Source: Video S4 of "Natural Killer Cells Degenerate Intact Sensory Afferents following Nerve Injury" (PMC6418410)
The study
The authors ask whether and how natural killer (NK) cells, a cytotoxic type of immune cell, interact with sensory neurons of the mouse dorsal root ganglion (DRG), using co-cultures and nerve injury in mice.

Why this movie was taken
It is part of the live calcium imaging of co-cultures. DRG neurons from adult mice, cultured for one day on coated glass, were loaded with the calcium indicator rhodamine 3-AM (magenta, brighter when calcium rises). NK cells from the spleens of adult NKp46-YFP mice (YFP, green) were stimulated with IL-2 for 48 h and added just before imaging. Single confocal sections are overlaid on bright-field (DIC, grey), in one panel. The printed clock runs from 0 to 90 min over 180 frames, so about 30 s per frame. Scale bar 50 µm. The video number is inferred from the file order, the clock and the large size of the neuron cell body; the frames do not print it.

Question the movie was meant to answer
How do the NK cells behave around adult DRG neurons, and does the calcium signal or the form of the neurites change during the co-culture, and if so where and when?

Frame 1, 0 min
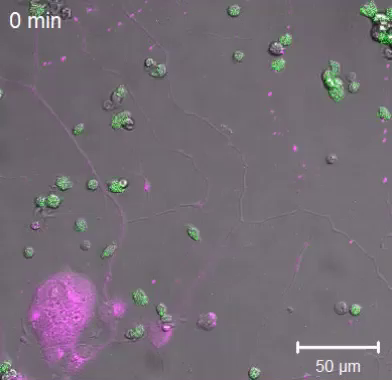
A dissociated adult sensory neuron is sharing its dish with IL-2-activated NK cells, which have just been added. The neuron's large soma, about 40 µm across, has lost its original axon to dissection and in one day of culture has regrown long, thin neurites. At rest, pumps and internal stores keep its cytosolic calcium low, and calcium enters through channels or membrane damage. NK cells crawl over surfaces and weigh activating against inhibitory ligands on what they touch. In other targets, a strong activating signal makes them form a synapse and release perforin and granzymes, and perforin pores let calcium in. The experiment asks whether neurites provoke such contacts and whether they suffer for it.

At the start, the soma gives strong rhodamine 3 signal while the main neurite is faint but continuous and mostly smooth; thickness and dye loading contribute to that difference, so this is only a baseline. Most YFP-positive NK cells are round, singly or in clusters, but a few are elongated, probably already crawling, including one beside the main neurite near the soma. Others lie next to the same neurite farther along, though proximity alone does not show recognition. The round YFP-negative cells are probably other splenocytes or NK cells with weak reporter. The scattered bright rhodamine 3 spots may be neurite fragments or varicosities, so not all of the culture is necessarily intact.

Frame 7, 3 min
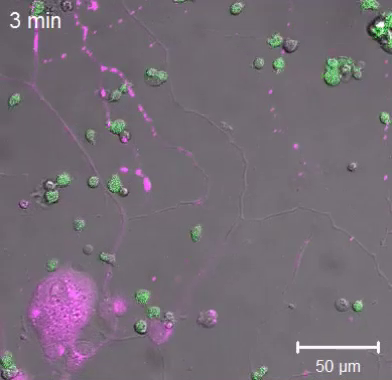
Within about 30 s, around clock 1 min, calcium jumps in several neurites far from the large soma, and they then recover unequally. Rhodamine 3 brightens in the straight neurite and past its junction into the main neurite. By 2 min the main neurite has nearly returned to baseline, so its pumps and stores probably still work, while the upper stretch stays loaded, suggesting an entry point there or just out of view. Two thin branches stay bright: one lights to its end bulb, and in the other the signal spreads farther along by 2 min. The soma hardly changes, which argues against whole-cell firing.

The persistent signal sits in discrete beads. Calcium-driven cytoskeletal breakdown could cause such swelling, but pre-existing varicosities could also be revealed by the dye. NK cells touch both thin branches and were already nearby beforehand. Perforin entry is therefore possible, but mechanical contact or spontaneous degeneration remain alternatives. The neurite along which other NK cells lie stays smooth, so proximity alone is insufficient.

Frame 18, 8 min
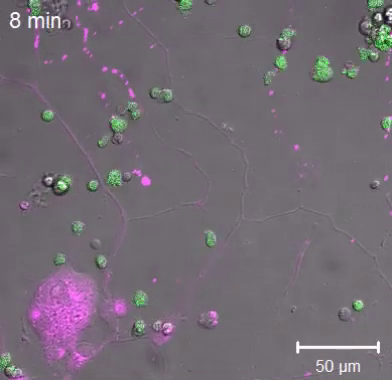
The calcium-loaded branches now divide into parts that recover and parts that appear to break up. In the long beaded branch, rhodamine 3 fades over a few minutes from the end joining the main neurite up to two NK cells, while a thin process remains visible in DIC along much of that stretch. Calcium clearance and relaxation of swellings probably explain this, though dye loss could too.

Beyond the NK cells, the signal narrows into separate beads. The end-bulb branch shortens and gathers into a compact bulb beside its NK cell, and the upper straight neurite keeps only a short bright piece. This suggests local cytoskeletal collapse or severing, but bead spacing alone cannot prove a break.

One NK cell stretches onto the beaded branch as fading proceeds, but another was already there, so cause stays open. A different NK cell crawls roughly 20 µm onto the main neurite, which remains smooth with no local calcium rise. The soma is steady, so damage remains confined to individual branches.

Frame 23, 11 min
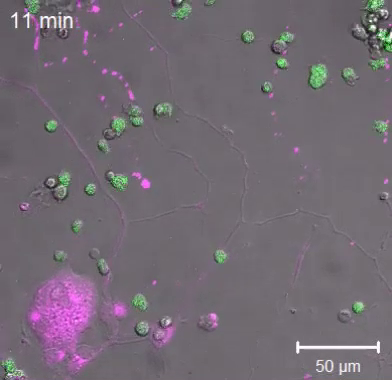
The calcium episode has settled into a quiet phase. No neurite shows a new rhodamine 3 rise, and the soma and smooth main neurite hold steady. The beads along the damaged branch keep their order and spacing, though a few small ones toward its far end fade. The beads are neither recovering like the stretch near the main neurite nor triggering their neighbours. This fits sealed or isolated fragments that retain dye and possibly high calcium, but continuity between them is still unproven.

The NK cells keep searching. One crawls roughly 10 µm onto a thin side branch below a neurite junction, elongates on arrival, then rounds up and stays for about a minute. It could be adhering or testing ligands there, but the branch shows no calcium rise or beading, so this brief contact has not visibly caused injury. Another NK cell moves along an already beaded trail until it abuts a bead. NK cells can therefore gather on neurites after fragmentation, and a cell beside a bead need not have made it.

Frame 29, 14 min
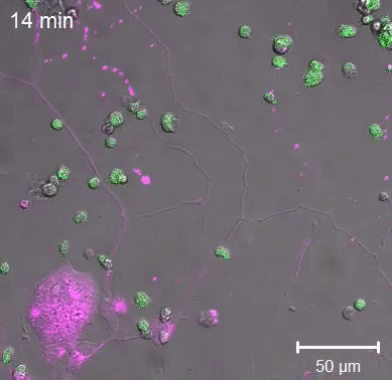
The NK cells keep surveying while the damaged branches stay broken up, and calcium shows no new wave. Two YFP-positive cells beside the main neurite each creep a few micrometres until they abut its shaft. It stays smooth with no clear local rhodamine 3 rise, so these early contacts do not visibly injure it. A killing response could still take longer to develop. Another NK cell, or small group, moves about 10 µm away from the neurite it was near, so such encounters can end without visible damage.

On an already beaded trail, one NK cell advances onto the next bead, again arriving after beading. Adhesion to debris could hold it there, but so could chance.

The bead chain and compact end bulb persist, while the remaining bright piece of the upper straight neurite dims. That could reflect calcium clearance or dye leaking from a failing fragment; a small focus shift could add to it. The soma remains intact and steady.

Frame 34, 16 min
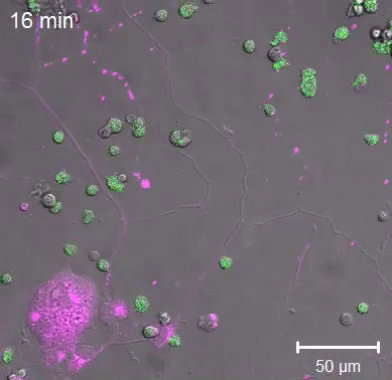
The NK cells are letting go of several neurites, both intact and broken, and calcium shows no new rise. The two cells that had crept up to the main neurite each shift a few micrometres off its shaft, which stays smooth. Those contacts therefore lasted only minutes and did no visible harm, as expected if activating signals were too weak for a stable synapse, though injury could still appear later.

The NK cells at the near end of the bead chain move about 8 µm away, uncovering a gap, but the beads keep their order and signal. The fragments thus persist without continued NK contact. On another trail, an NK cell slides off one bead toward the next, leaving the first bright, with no sign that it engulfed it.

A larger NK cell or pair crawls onto the recovered stretch of the beaded branch. The thin process just beyond it is now hard to see in DIC, perhaps from retraction or severing, though focus or the overlying cell could hide it.

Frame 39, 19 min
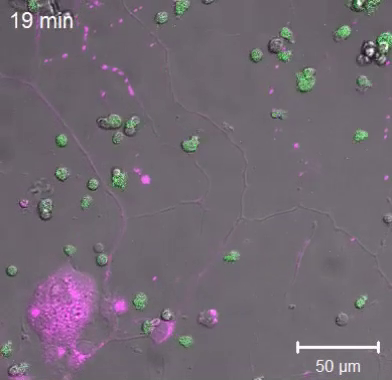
The NK cells keep sampling neurites without setting off a clear new calcium wave. One beside the main neurite near the soma extends toward the shaft for about a minute, then rounds up again. The shaft remains continuous without beading. Several thin neurites show slightly more rhodamine 3 signal, but their DIC outlines sharpen too, so focus is a likelier cause than calcium entry.

The damaged branch gives a better clue. The thin process leading from its last bead is visible again, so its earlier disappearance was probably focus and not retraction. The larger NK cell or pair moves about 8 µm along the recovered stretch, and that stretch's visible end now lies roughly 10 µm farther back. The neurite may be retracting with the cell attached, or the cell may be tugging it; a hidden segment is still possible.

On another trail, an NK cell flattens over the next bead while the one it left persists, so sampling debris does not mean prompt clearance.

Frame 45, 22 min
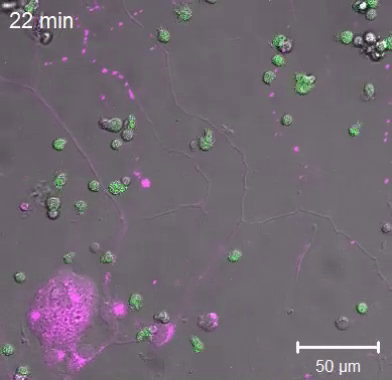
The NK cells return to the main neurite, and one of them settles on it near the soma. After its earlier brief extension, this cell crawls about 4 µm onto the shaft, taking roughly a minute, and stays. The shaft looks fainter just above it, but other neurites dim too, so focus drift is likely; there is no calcium rise to mark membrane damage. Farther along, an NK cluster closes in on the shaft opposite another cell.

The larger NK pair glides about 10 µm off the damaged branch, and a thin process now appears beneath its former position, nearly linking the bead chain to the recovered stretch. This weakens my earlier suggestion of retraction or tugging: that segment was probably hidden or out of focus.

The side branch now seems to end about 9 µm short of the main neurite. The gap widens gradually with no NK cell there, suggesting retraction or lifting out of focus, without evidence of killing. Elsewhere, NK cells gather along an already beaded trail.

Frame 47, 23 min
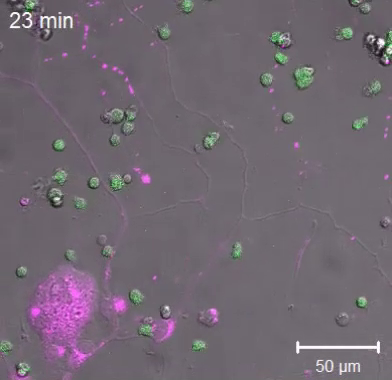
The main neurite is holding up under its settled NK cell. Beside the soma, the shaft that looked interrupted below this cell can now be followed past it as one process carrying rhodamine 3 signal. The gap closes within about 30 s while other thin neurites also sharpen, so it is better explained by returning focus than by repair or a calcium rise. A YFP-negative cell crawls roughly 5 µm closer to the contact without visible effect.

The side branch is again visible almost to the main neurite, so my suggestion of retraction was probably wrong. On the damaged branch, a thin process now runs nearly unbroken from the last bead to the recovered stretch. This argues against a large physical gap there, though DIC cannot show whether the cytoplasm is still connected. A small YFP-negative cell moves onto the recovered stretch without triggering calcium entry, and the beads persist. Over this minute, injury is not visibly spreading.

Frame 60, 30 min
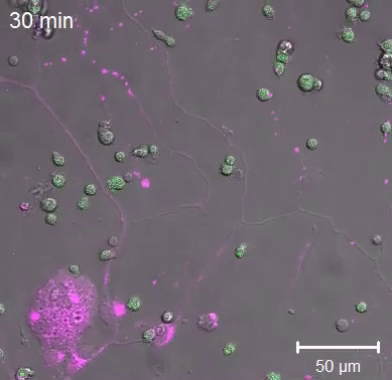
The NK cells are now concentrating on neurites that are already broken up, but they do not clear them and no new calcium wave follows. On one beaded trail, an NK cell crawls over a rhodamine 3-bright bead between about 26 and 29 min, then sits on its other side. The bead stays in place throughout, so the cell passed over it and neither engulfed nor dragged it. Another crawls roughly 10 µm in about 1.5 min onto a second beaded trail at the edge of the field. These arrivals probably reflect adhesion to exposed membrane or ligands, though random crawling could also produce them.

Intact neurites attract visits too: one NK cell stretches to about 15 µm beside a thin neurite, and the NK pair that left the damaged branch nears a neighbouring neurite. Neither neurite beads. The NK cell near the soma remains on the main neurite, joined by a YFP-negative cell, yet the shaft stays continuous. After about eight minutes, this lasting contact still shows no visible killing.

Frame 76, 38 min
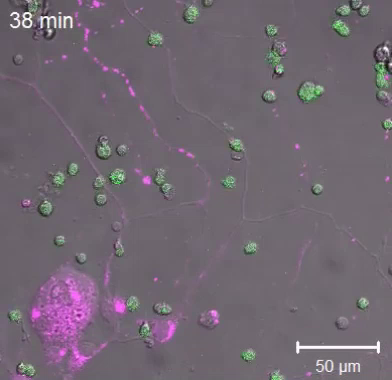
The damaged branch enters a second phase of injury, which begins away from the old beads. At about 34 min two new swellings light up in rhodamine 3 at the start of the branch's bend, some 45 µm past the last old bead on the stretch that had recovered. The gap between them fills only at 36-38 min, while the old beads also brighten, and by 38 min separate swellings span about 50 µm. The main neurite does not change, which argues against simple refocusing. Calcium may be overwhelming the pumps and activating calpain, which breaks down the cytoskeleton; in cut DRG axons a calcium rise comes just before fragmentation (PMC8973397).

An NK cell was there at the onset. From about 32 min one of a pair lies against the branch, and at 33-34 min it stretches a tip onto it, roughly 10 µm from where the swellings appear within the next minute. The pair then withdraws before the larger rise. This timing fits a brief NK hit that opens the membrane, but one coincidence in an already injured branch does not prove it. My earlier view of this stretch as recovered was too optimistic.

Elsewhere, an NK cell settles on the neighbouring neurite from about 34 min, and others contact the main neurite. Neither beads.

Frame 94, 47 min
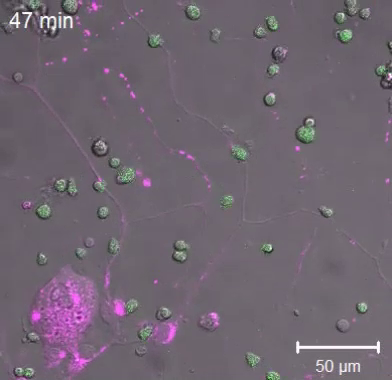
The second calcium episode peaks and then stalls before reaching the main neurite. At 39 min rhodamine 3 signal surges around the branch's bend, but by 41 min the corner nearest the main neurite has dimmed again. The last stretch to the main neurite stays smooth and continuous, probably because pumps and stores still cope there. The swellings above the corner persist. Farther out, several older beads fade after 39 min, leaving gaps that suggest dye loss from failing fragments.

An NK cell abuts the bright stretch at 39 min, but this surge had begun by 38 min, before it arrived. It and its partner cross the branch by 41 min and end up roughly 25 µm away without beading the segment they crossed.

Two NK contacts now coincide with small local rises. On the neighbouring neurite, rhodamine 3 brightens over several micrometres at the edge of the settled NK cell by about 43 min, while the neurite on either side stays dim. On the main neurite, a small bright spot appears beside an NK cell from about 43 min. Local calcium entry at the contact could explain both. Neither place beads. Another NK cell settles on a side neurite, and the large NK pair reaches a bead that was already there.

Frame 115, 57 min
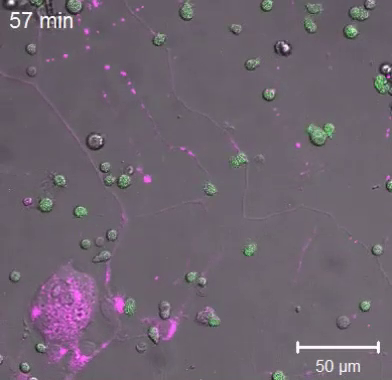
An NK cell that has stayed on the neighbouring neurite since about 34 min may now be injuring it. From around 52 min, rhodamine 3 signal strengthens along roughly 10 µm of neurite just above the cell and is strongest at 57 min, while the stretch below stays smooth and dim. After some 20 min of contact, this could be calcium entering through membrane damage or channels at the contact. The cell has also slid several micrometres down the neurite, so part of the bright stretch may only have been uncovered, and there is no break yet.

On the damaged branch, the swellings above the bend had mostly faded by 50–52 min, before an NK cell crawled onto the bend around 54 min. Part of this second injury has therefore subsided, through calcium clearance or dye loss.

The bright spot on the main neurite disappears as its NK cell moves on, leaving the shaft continuous. Another NK cell travels about 40 µm along the side neurite without visibly beading it.

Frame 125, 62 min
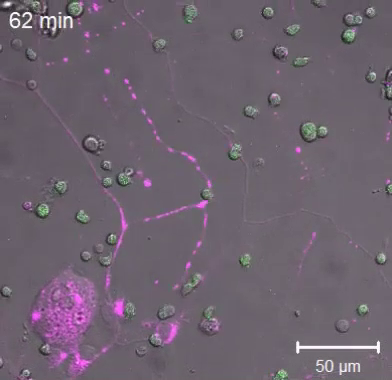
A third calcium episode sweeps the damaged branch and, for the first time since the opening minutes, clearly enters the main neurite. Rhodamine 3 is quiet at 60 min; about half a minute later the old bead chain, the bend, the stretch toward the main neurite and a faint branch leaving the bend all light up together, mostly as swellings. The main neurite brightens over about 20 µm around its junction, then over the next half-minute to about 40 µm, spreading both ways along the shaft, while the soma holds steady. That order suggests calcium entering from the branch faster than pumps can clear it. The smooth stretch I thought was coping has now beaded.

Two NK contacts precede the surge: one cell near the bend since about 54 min, and a pair stretching along the far end of the faint branch by 60 min. Either could have opened the membrane, but prior damage may suffice. A separate short neurite also brightens with no NK cell on it.

On the neighbouring neurite, the NK cell shifts over much of the suspect stretch and hides it. The part still visible beside the cell remains brighter than the neurite on either side, still without beading, so a local calcium rise there is not excluded.

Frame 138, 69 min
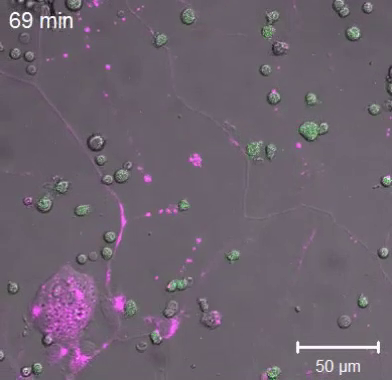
The third calcium episode ends with the damaged branch coming physically apart. At about 62.5 min the bead chain's far end lets go and springs back nearly 30 µm toward the bend in a minute. It then slows, ending about 65 µm from where it started by 69 min with its beads gathered into one clump. Fast-then-slow recoil fits release of stored tension after calcium-driven loss of cytoskeleton and adhesion. The beads are drawn in together, so they were probably still tethered, and not the isolated fragments I suggested earlier.

Around the bend, gaps open from about 63-64 min. The chain separates, the faint branch's upper end lets go and shortens toward its far end, and the stump draws back about 17 µm toward the main neurite. The NK cell at the bend moves with it, either holding on, pulling or following. At the faint branch's far end, a rhodamine 3 spot under the NK pair shifts about 4 µm; it may be stuck to a cell or only drawn along with the neurite.

The main neurite remains bright around its junction for over seven minutes, unlike its early recovery, but does not break. On the neighbouring neurite, a second NK cell arrives as the first slides off its bright stretch. That stretch is again clearly brighter than the neurite around it, without beading.

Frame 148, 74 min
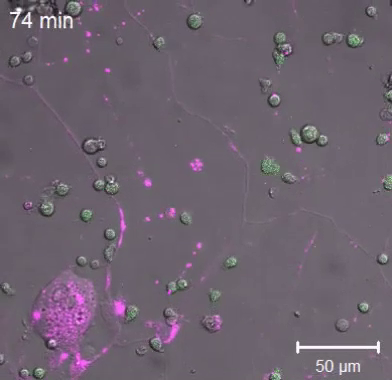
The third episode is now winding down, and the shortened branch settles without further recoil. Its outer beads draw together over several minutes, while the thin link to the main neurite becomes hard to see from about 71-72 min, suggesting thinning or separation. The NK cell at its tip moves roughly 5 µm away by 74 min. The beads stay gathered without it, so continued pulling is not needed to hold them there.

On the main neurite, rhodamine 3 signal dims at the edges of the bright stretch but persists near the junction, fitting slow, incomplete calcium clearance. An NK cell elongates against the shaft nearer the soma and hides part of it, so its continuity there is uncertain.

On the neighbouring neurite, the NK cell present since about 34 min and its companion leave by about 73 min. The exposed neurite is continuous and unbeaded, but the few micrometres where that cell first sat stay bright in rhodamine 3 after it has gone. This was therefore more than a covered or uncovered segment: a lasting local calcium load, or a dye-filled swelling, remains at the contact site, short of visible breakdown.

The rhodamine 3 spot by the NK pair stays in place while one cell reaches another fragment, then withdraws without taking it.

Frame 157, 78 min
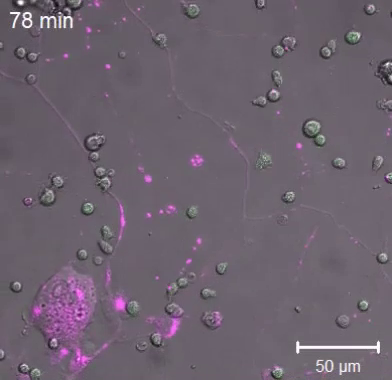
The calcium-loaded part of the main neurite is holding together but not recovering fully. Its swollen core beside the junction stays bright in rhodamine 3, now more than 15 min after the third surge, although the bright stretch has shortened from about 40 to 25 µm. The soma shows no rise; its slow dimming is probably bleaching or a focus change. Pumps may be losing against a persistent leak, or the dye may be trapped in a swelling. The elongated NK cell shifts a few micrometres off the shaft, uncovering a thin, dim thread that appears to run on toward the soma. This makes a break beneath it less likely.

The shortened branch keeps its bead spacing, although the NK cell at its tip moves a few micrometres farther away.

Near the soma, an NK cell beside a bead trail changes shape while a rhodamine 3 spot passes from its rim to within its outline. The spot itself stays put, so the cell is probably sliding over anchored debris without taking it up. On the neighbouring neurite, the short bright stretch persists with no NK cell touching it. On the large neurite farther off, a YFP-negative cell arrives without visible beading.

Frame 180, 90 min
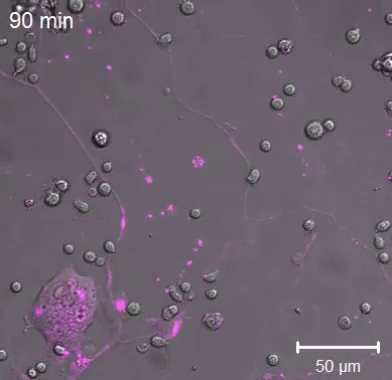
The culture ends with injury confined to particular neurites, and no fourth calcium wave follows over these 12 minutes. The main neurite's swelling stays bright in rhodamine 3 nearly 30 min after the third surge, while its flanks look thinner. Trapped dye in a lasting varicosity or a continuing leak could explain this. An NK cell lingers where the shaft thins toward the soma, so continuity there is unresolved. Farther out, shifting cells uncover a longer smooth stretch of shaft. The soma keeps dimming slowly without any rise, and the retracted branch keeps its beads.

On the neighbouring neurite, a spread NK cell crawls about 10 µm back into contact by 84 min and stays, without beading or a new calcium rise. The short stretch where the earlier NK cell sat fades only a little and is still brighter than the neurite around it at 90 min. A local change can thus outlast the contact without breaking the neurite. Another NK cell reaches an already beaded neurite by 90 min.

Near the soma, the rhodamine 3 spot beside an NK cell barely moves as the cell shifts away, as expected for debris fixed to the substrate. Long NK contact here leaves at most a local mark, although delayed killing remains possible.

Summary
IL-2-activated NK cells crawl among an adult sensory neuron and its regrown neurites, making contacts that last from a minute to tens of minutes. Calcium, reported by rhodamine 3, rises in particular neurites while the soma shows no matching rise. Around 1 min several distal neurites load with calcium. The main neurite recovers, while one branch retains beads. Between about 34 and 39 min calcium rises again in that branch, starting at its bend well beyond the old beads just as an NK cell touches it. At about 61 min a third surge fills the branch within half a minute and enters the main neurite. The branch then opens gaps, and its far end recoils almost 30 µm in the first minute and about 65 µm by 69 min. By 90 min only a clump and separated beads remain of it, and the main neurite keeps a bright swelling near the former junction. The likely sequence is calcium entry, exhausted pumping, cytoskeletal breakdown and loss of attachment. Perforin from NK cells could open the membrane, but degeneration from earlier injury could do the same; cut DRG axons also load with calcium just before they fragment (PMC8973397).

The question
The movie answers this partly. NK cells repeatedly approach, stretch on and leave neurites, intact or beaded (14, 30 and 90 min). Both calcium and neurite form change: locally around 1–3 min, again at 34–39 min, and most strongly at 61–62 min, followed by fragmentation through 69 min. The frames at 30, 62 and 90 min show one branch intact near its junction, then beaded, then broken. Some NK contacts coincide with local rises (34 and 43 min), but many others cause no beading and no NK-free control is shown, so cause stays open. In a companion calcium movie of another co-culture from the study, many more neurites bead within 90 min. YFP fades, probably from bleaching, so late cell identity is less secure.

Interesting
1. Calcium injury recurs in one branch, with partial recovery between episodes. The second episode begins about 45 µm from the old beads, within a minute of an NK cell stretching a tip onto the branch nearby. A persistent leak or repeated NK hits could each explain the recurrence. The recurrence is clear, its source is not. Perforin-deficient NK cells, NK-free cultures and calcium-free medium would help separate these.

2. The bead chain stayed tethered, then recoiled, fast for about a minute and slowly for several more. This suggests stored tension released as adhesion or cytoskeleton failed. I am fairly sure of the recoil, less of its mechanism. Calpain inhibitors, membrane and tubulin labels, and laser cutting of healthy branches could test it.

3. A neighbouring neurite carried an NK cell from about 34 to 73 min, and another later, without beading. Yet a stretch of several micrometres at the contact brightens by about 43 min and stays bright to 90 min, long after the first cell has left, while the neurite on either side stays dim. Sublytic perforin can raise calcium rapidly in other target cells (PMC8785960), so this may be a sublethal hit; dye trapped in a small swelling is the alternative. Degranulation and membrane-permeability reporters, with staining for NK ligands after imaging, could tell them apart.

